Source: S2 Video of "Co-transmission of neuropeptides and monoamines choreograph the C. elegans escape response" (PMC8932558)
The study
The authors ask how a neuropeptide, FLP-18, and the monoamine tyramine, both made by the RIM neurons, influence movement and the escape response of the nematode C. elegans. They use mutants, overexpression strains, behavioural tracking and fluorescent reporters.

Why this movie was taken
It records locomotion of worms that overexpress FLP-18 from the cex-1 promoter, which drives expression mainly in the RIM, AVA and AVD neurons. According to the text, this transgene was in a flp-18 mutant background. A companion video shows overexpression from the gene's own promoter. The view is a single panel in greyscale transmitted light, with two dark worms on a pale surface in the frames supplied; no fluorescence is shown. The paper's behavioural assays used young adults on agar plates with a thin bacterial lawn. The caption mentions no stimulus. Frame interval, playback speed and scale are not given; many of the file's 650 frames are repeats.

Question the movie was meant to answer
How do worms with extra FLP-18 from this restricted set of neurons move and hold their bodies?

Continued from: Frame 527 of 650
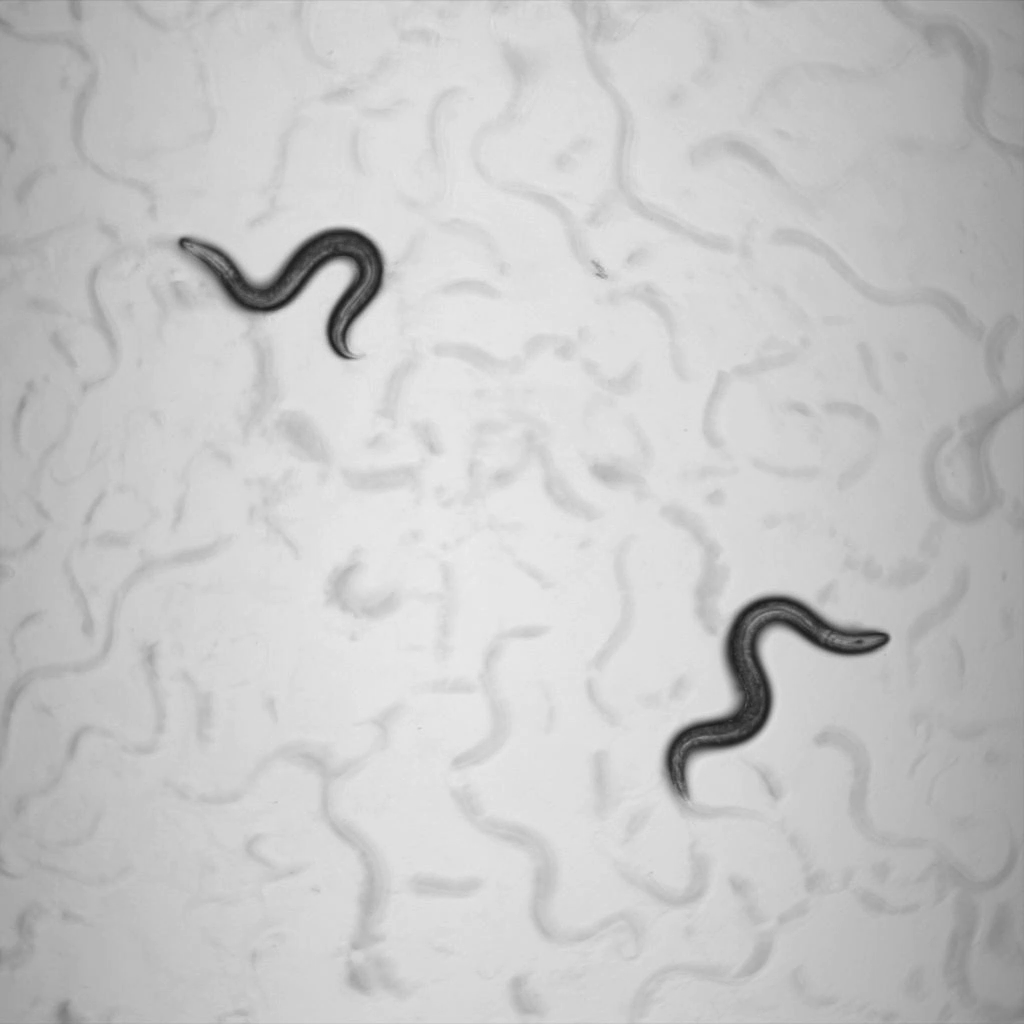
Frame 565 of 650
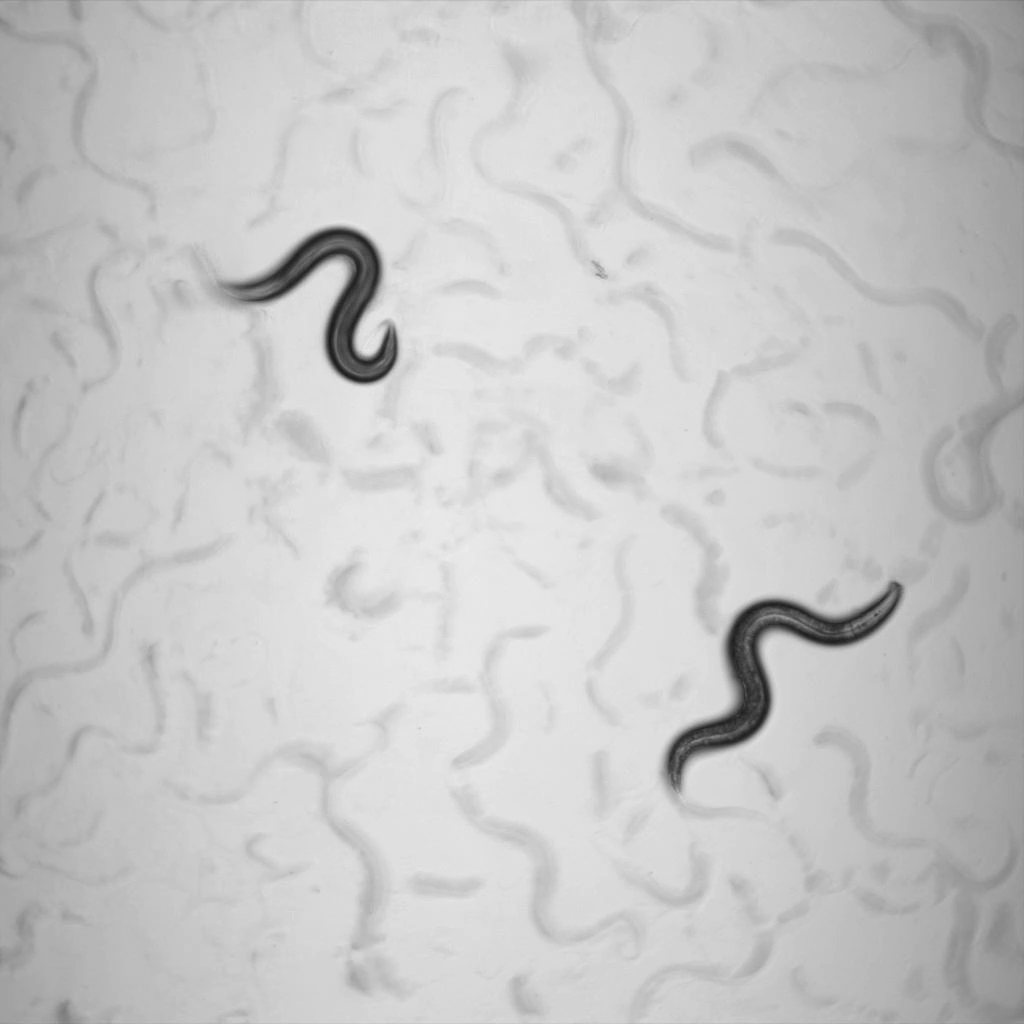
The left worm stops reversing, probes with its head, then launches another fast reversal, so AVA/A-type drive probably lapses and returns. During the pause its head flexes to one side, then extends and bends to the other, while its body bends hold and its tail barely moves. Head motor neurons are therefore active without much forward propulsion. The head then straightens and is pulled back by roughly a quarter of a body length, mostly at the end and fast enough to smear it. The small tail flexion seen earlier deepens into a hook as the body slides past its nearly fixed main bend. Backward bends are thus still initiated at the tail.

The right worm's head swings into a hook and partly opens, with at most a slight forward creep. It does not join the retreat, so a shared disturbance is again unlikely. Excess FLP-18 could make reversals start more often, as the left worm's repeated bouts would suggest. In other work, however, higher FLP-18 shortens reversals, and its loss raises AVA activity (PMC5965667), so simple over-excitation of AVA is not the obvious explanation. The right worm does not match these bouts, and there is no control.

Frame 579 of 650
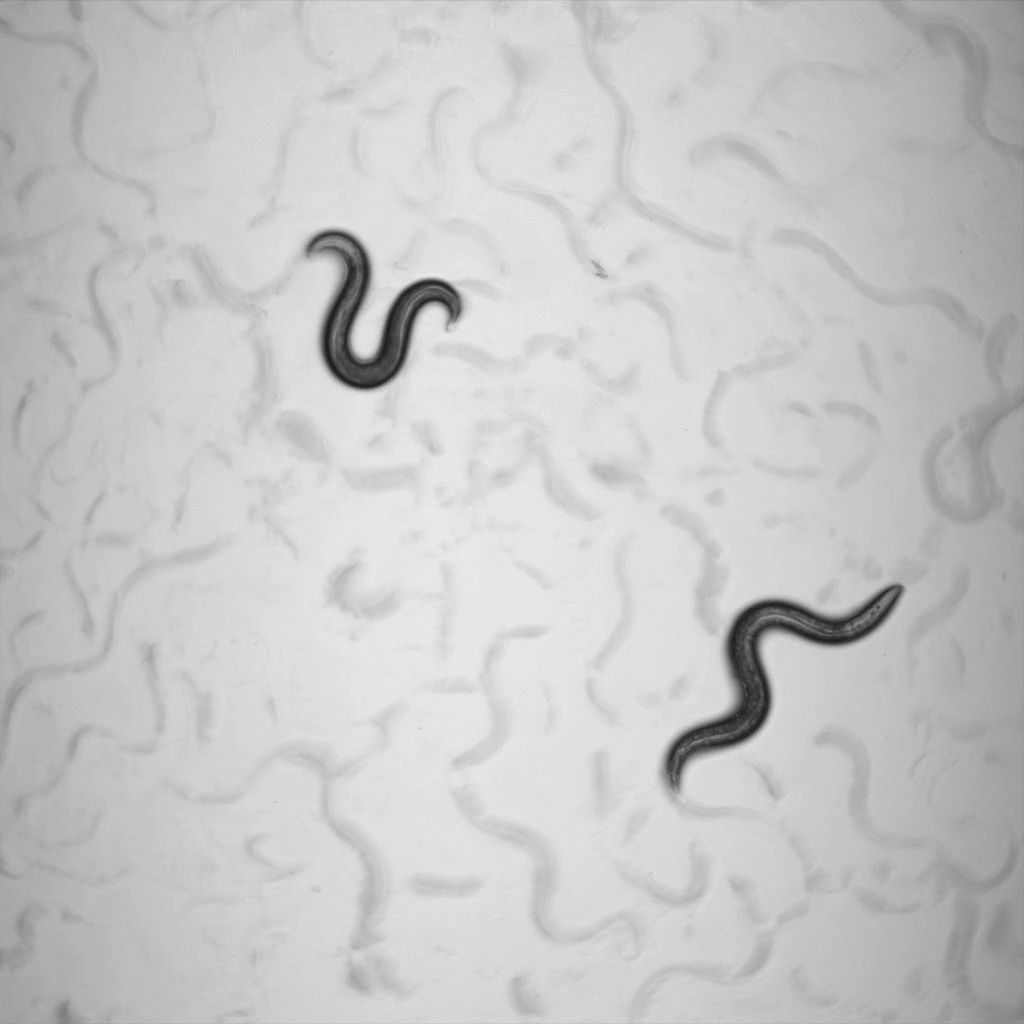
The left worm carries its reversal through, probably under continued AVA and A-type motor neuron drive. Its head slips back fairly steadily by about another quarter of a body length, leaving an imprint. The posterior muscles release the tail hook, straighten the tail, then contract on the opposite side to form a new hook. Meanwhile the large bend ahead stays nearly fixed on the surface, so the backward wave is moving headward along the body. This quick alternation argues against excess FLP-18 locking the tail muscles in contraction here, although the wave is still deep. The head keeps close to its old track and takes up the neck's bend without side-to-side sweeps, consistent with tyramine-dependent suppression.

The right worm holds its body wave almost unchanged, and only its head tip flexes slightly. Forward drive is therefore minimal, and it does not share the reversal. This contrast between worms still cannot separate FLP-18 effects from individual behavioural state.

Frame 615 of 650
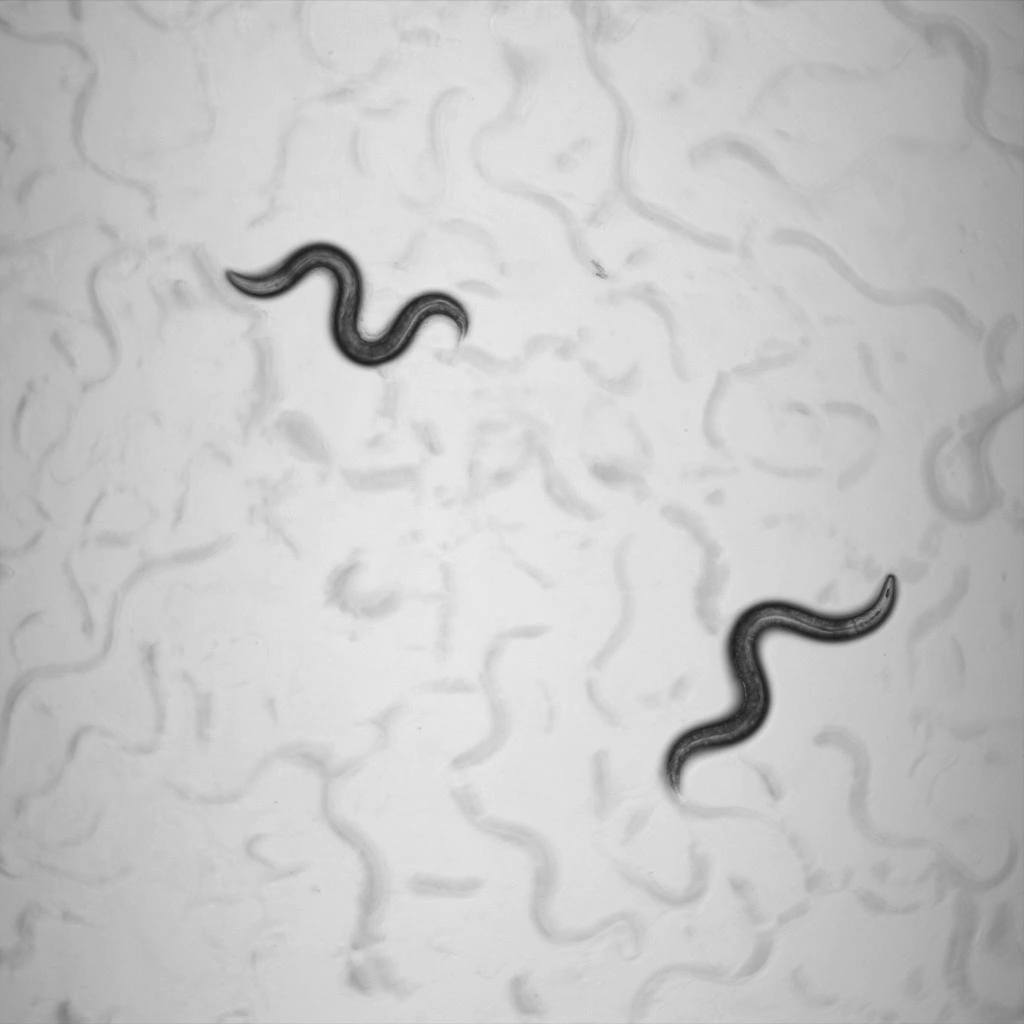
The left worm's reversal ends early in this interval, so AVA/A-type drive has probably waned and weak forward drive is beginning. Its tail first pushes back a little further and lengthens the hook, then stays almost in place. The head instead curls, opens, curls deeply again and extends by roughly 15% of a body length before its tip bends to the opposite side. Head motor neurons are thus alternating again, as expected if tyramine-dependent suppression lifts with the end of backward drive.

The tail hardly draws in, so most of this extension comes from the head hook opening and the deep midbody bend becoming shallower, with at most slight forward creep. This relaxation shows that the muscles are not locked in deep flexion, although excess FLP-18 could still deepen bends during reversals or slow the return to forward crawling.

The right worm holds its body wave and tail in place and flexes only its head, so it is still pausing, which ordinary behaviour on food could also explain.

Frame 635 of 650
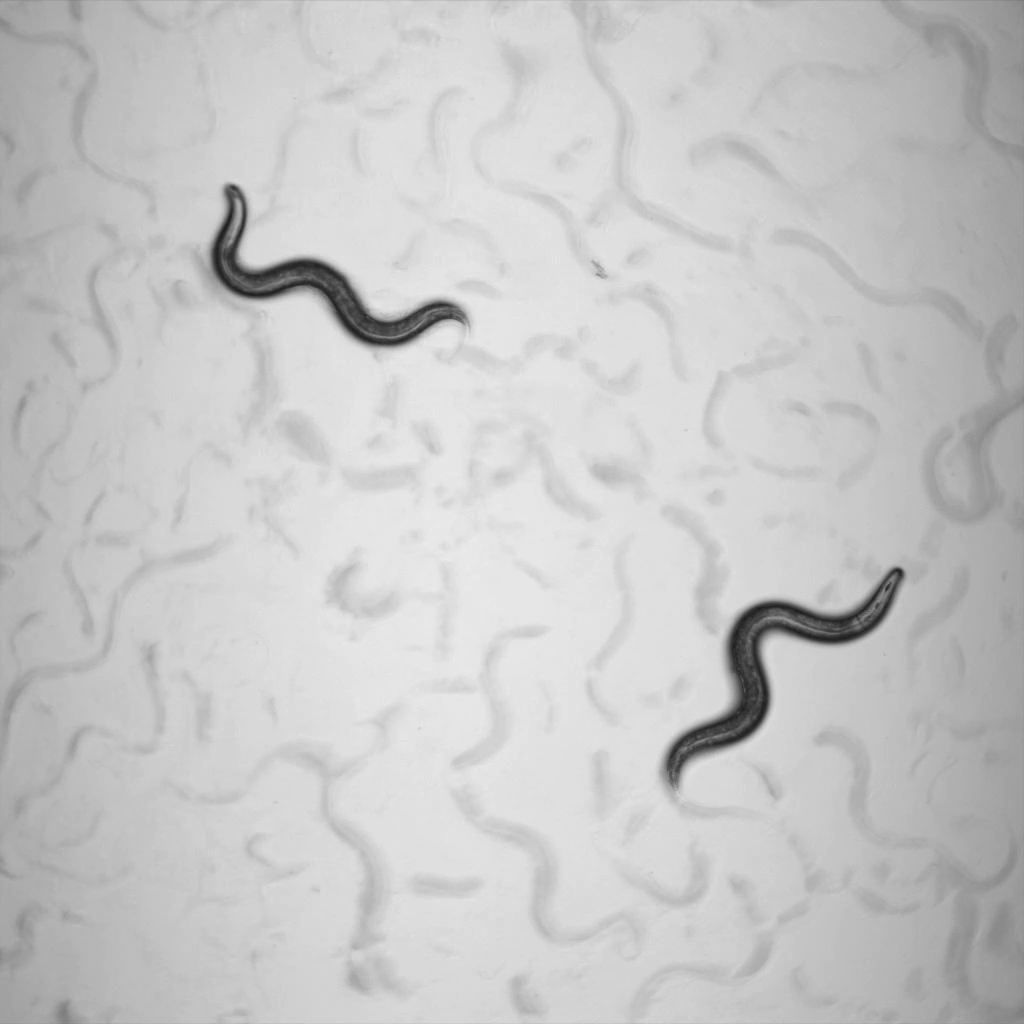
The left worm reaches forward mainly by relaxing its bends, so AVB/B-type forward drive is probably present but weak, and it engages mainly the front half of the body. Its head flexes to one side, curls into a hook, then opens and extends, and finally the tip flexes the other way. The neck keeps that first bend, so it moves from the head into the neck, as expected if B-type neurons pass bends tailward.

The front of the body moves ahead by roughly a fifth of its length while the tail advances by only a few percent. Progressive straightening of the deep midbody bends supplies most of that reach, and the tail hook also opens slightly. The muscles have now relaxed from the deep reversal posture into a shallower wave. Any FLP-18 effect on bend depth would therefore be changeable rather than a fixed contraction, though reversal bends can be deep in normal worms too.

The right worm still pauses, with only small head flexions.

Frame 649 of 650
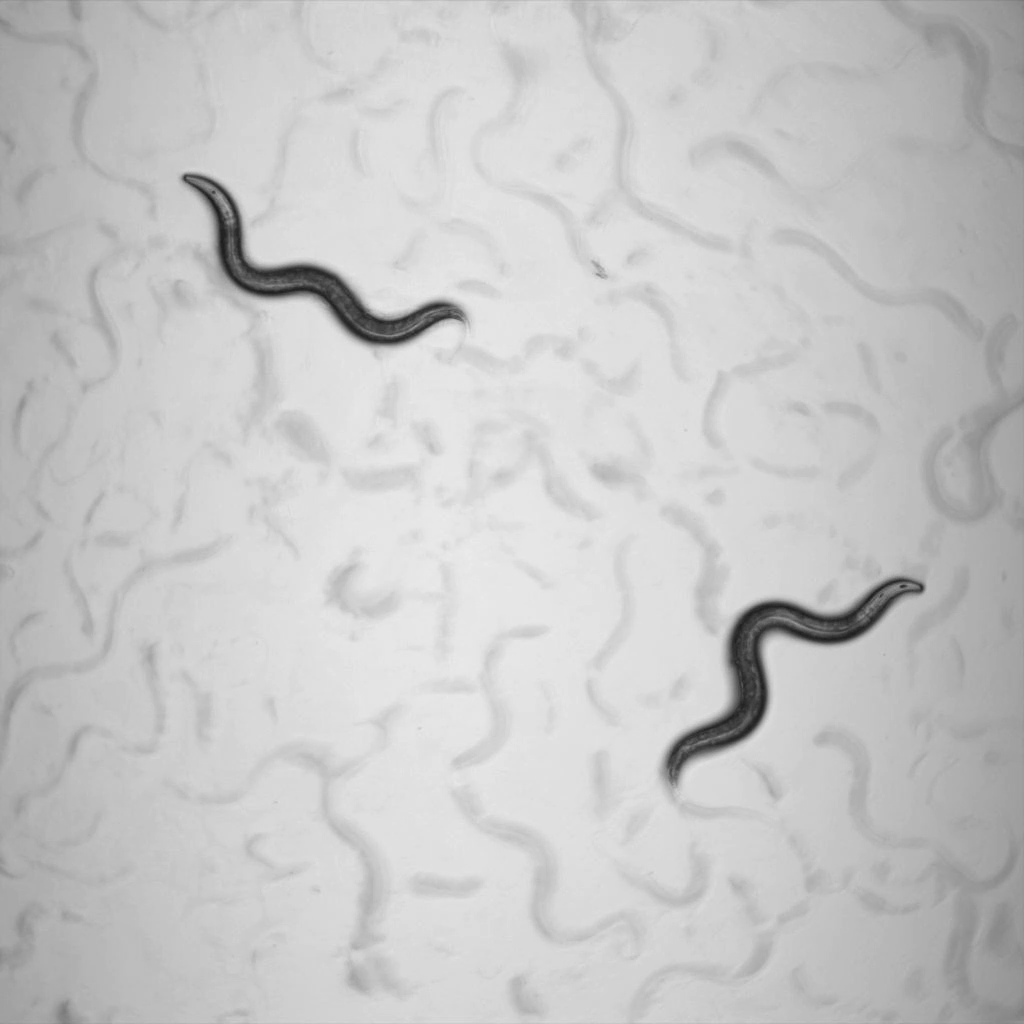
The left worm's forward run does not develop: its head and neck motor neurons stay active, but the body wave almost stalls. Its head tip swings across to the opposite side, partly straightens and extends, then bends to that side again. The neck takes up some of this new bend and the bend behind it becomes a little shallower, while the midbody and tail hold their places. AVB/B-type drive therefore probably remains weak.

The right worm also keeps its midbody and tail almost fixed, but its head flexes away from the neck's curve and reaches slightly outward.

Both worms thus end in a similar pause, with head alternation and moderate body bends intact. Excess FLP-18 might reduce the drive that turns head bends into propulsion, but pausing on food could look the same. These two worms, without controls, cannot decide it.

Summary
Crawling depends on body-wall muscles bending in an alternating wave. AVA/AVD and A-type motor neurons drive it backward, AVB/PVC and B-type forward; these circuit states are inferred from movement, as no neuron is imaged. The left worm makes six reversals: about frames 53–85 (just over half a body length, folding into a loop), 245–251 (a tenth), 381–403 (a third), 435–467 (over a quarter), 513–533 (a quarter) and 557–583 (half). The right worm makes two, from 71 until after 95 (at least 40% of its length, its tail closing into a coil) and 381–403 (about 15%), the second starting together with the left worm. Between reversals both pause or creep forward while their heads keep bending; no forward run exceeds about a third of a body length. During reversals the heads mostly stay within a few percent of a body length of their tracks, with 5–7% excursions near some starts (frames 61, 77) and one outward swing before a reversal had ended (frame 465). Suppression of head movement is thus largely present but not perfect. By frame 649 both worms pause, the left one in a shallower wave. Real durations cannot be given because the frame interval is unknown.

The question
These worms make little net progress, reverse (the left one repeatedly), and hold deep bends not only in reversals but for long stretches of creeping and pausing. Their sharpest midbody bend is typically about 75–85 degrees of turn over a fifth of the body from frames 171 to 560. In the companion movies the same measure is about 50–60 in one touched wild-type worm and 76 in the reversal of one touched FLP-18 overexpresser. The caption for worms overexpressing from FLP-18's own promoter also reports deep bends and more reversals. The posture here therefore resembles FLP-18 overexpression more than that wild-type worm. The body is neither limp nor locked: both worms show moderate bends early, the left one again at the end, and dorsal-ventral alternation is intact. The cause remains unproven: two differing worms, single and differently stimulated comparison worms, and possible pausing on food leave it open. In other work more FLP-18 shortens reversals, and its loss raises AVA activity (PMC5965667), so frequent reversals need not mean an over-excited AVA.

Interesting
1. Head bending continues while the body wave nearly stalls (frames 171–379 and 585–649); the front half reaches forward while the tail advances only a few percent. Head circuits may run without fully recruiting B-type motor neurons. The dissociation is fairly certain, its cause is not. Compare flp-18 mutants, wild type and this strain on and off food, with calcium imaging of AVB and B-type neurons.

2. Deep bends outlast the reversals that make them. The left worm's fold persists from its first reversal through frames 85–379, and the right worm's tail coil opens only into a hairpin that stays deep during slow forward creeping. Peptide could prolong muscle contraction, or the bends may simply remain because no wave carries them away. Confidence is moderate for the pattern, low for the cause. Measure curvature by direction and speed in all genotypes and in FLP-18 receptor mutants.

3. The worms withdraw almost together near frame 381, with no visible shift of the plate or loss of focus. The left worm then reverses three more times, the right not again, but the left had already reversed twice before. A vibration could have triggered both, with different persistence in AVA/RIM excitability; coincidence is possible, so confidence is low. Deliver timed plate taps and compare later reversal rates, including in touch-insensitive mec-4 worms.

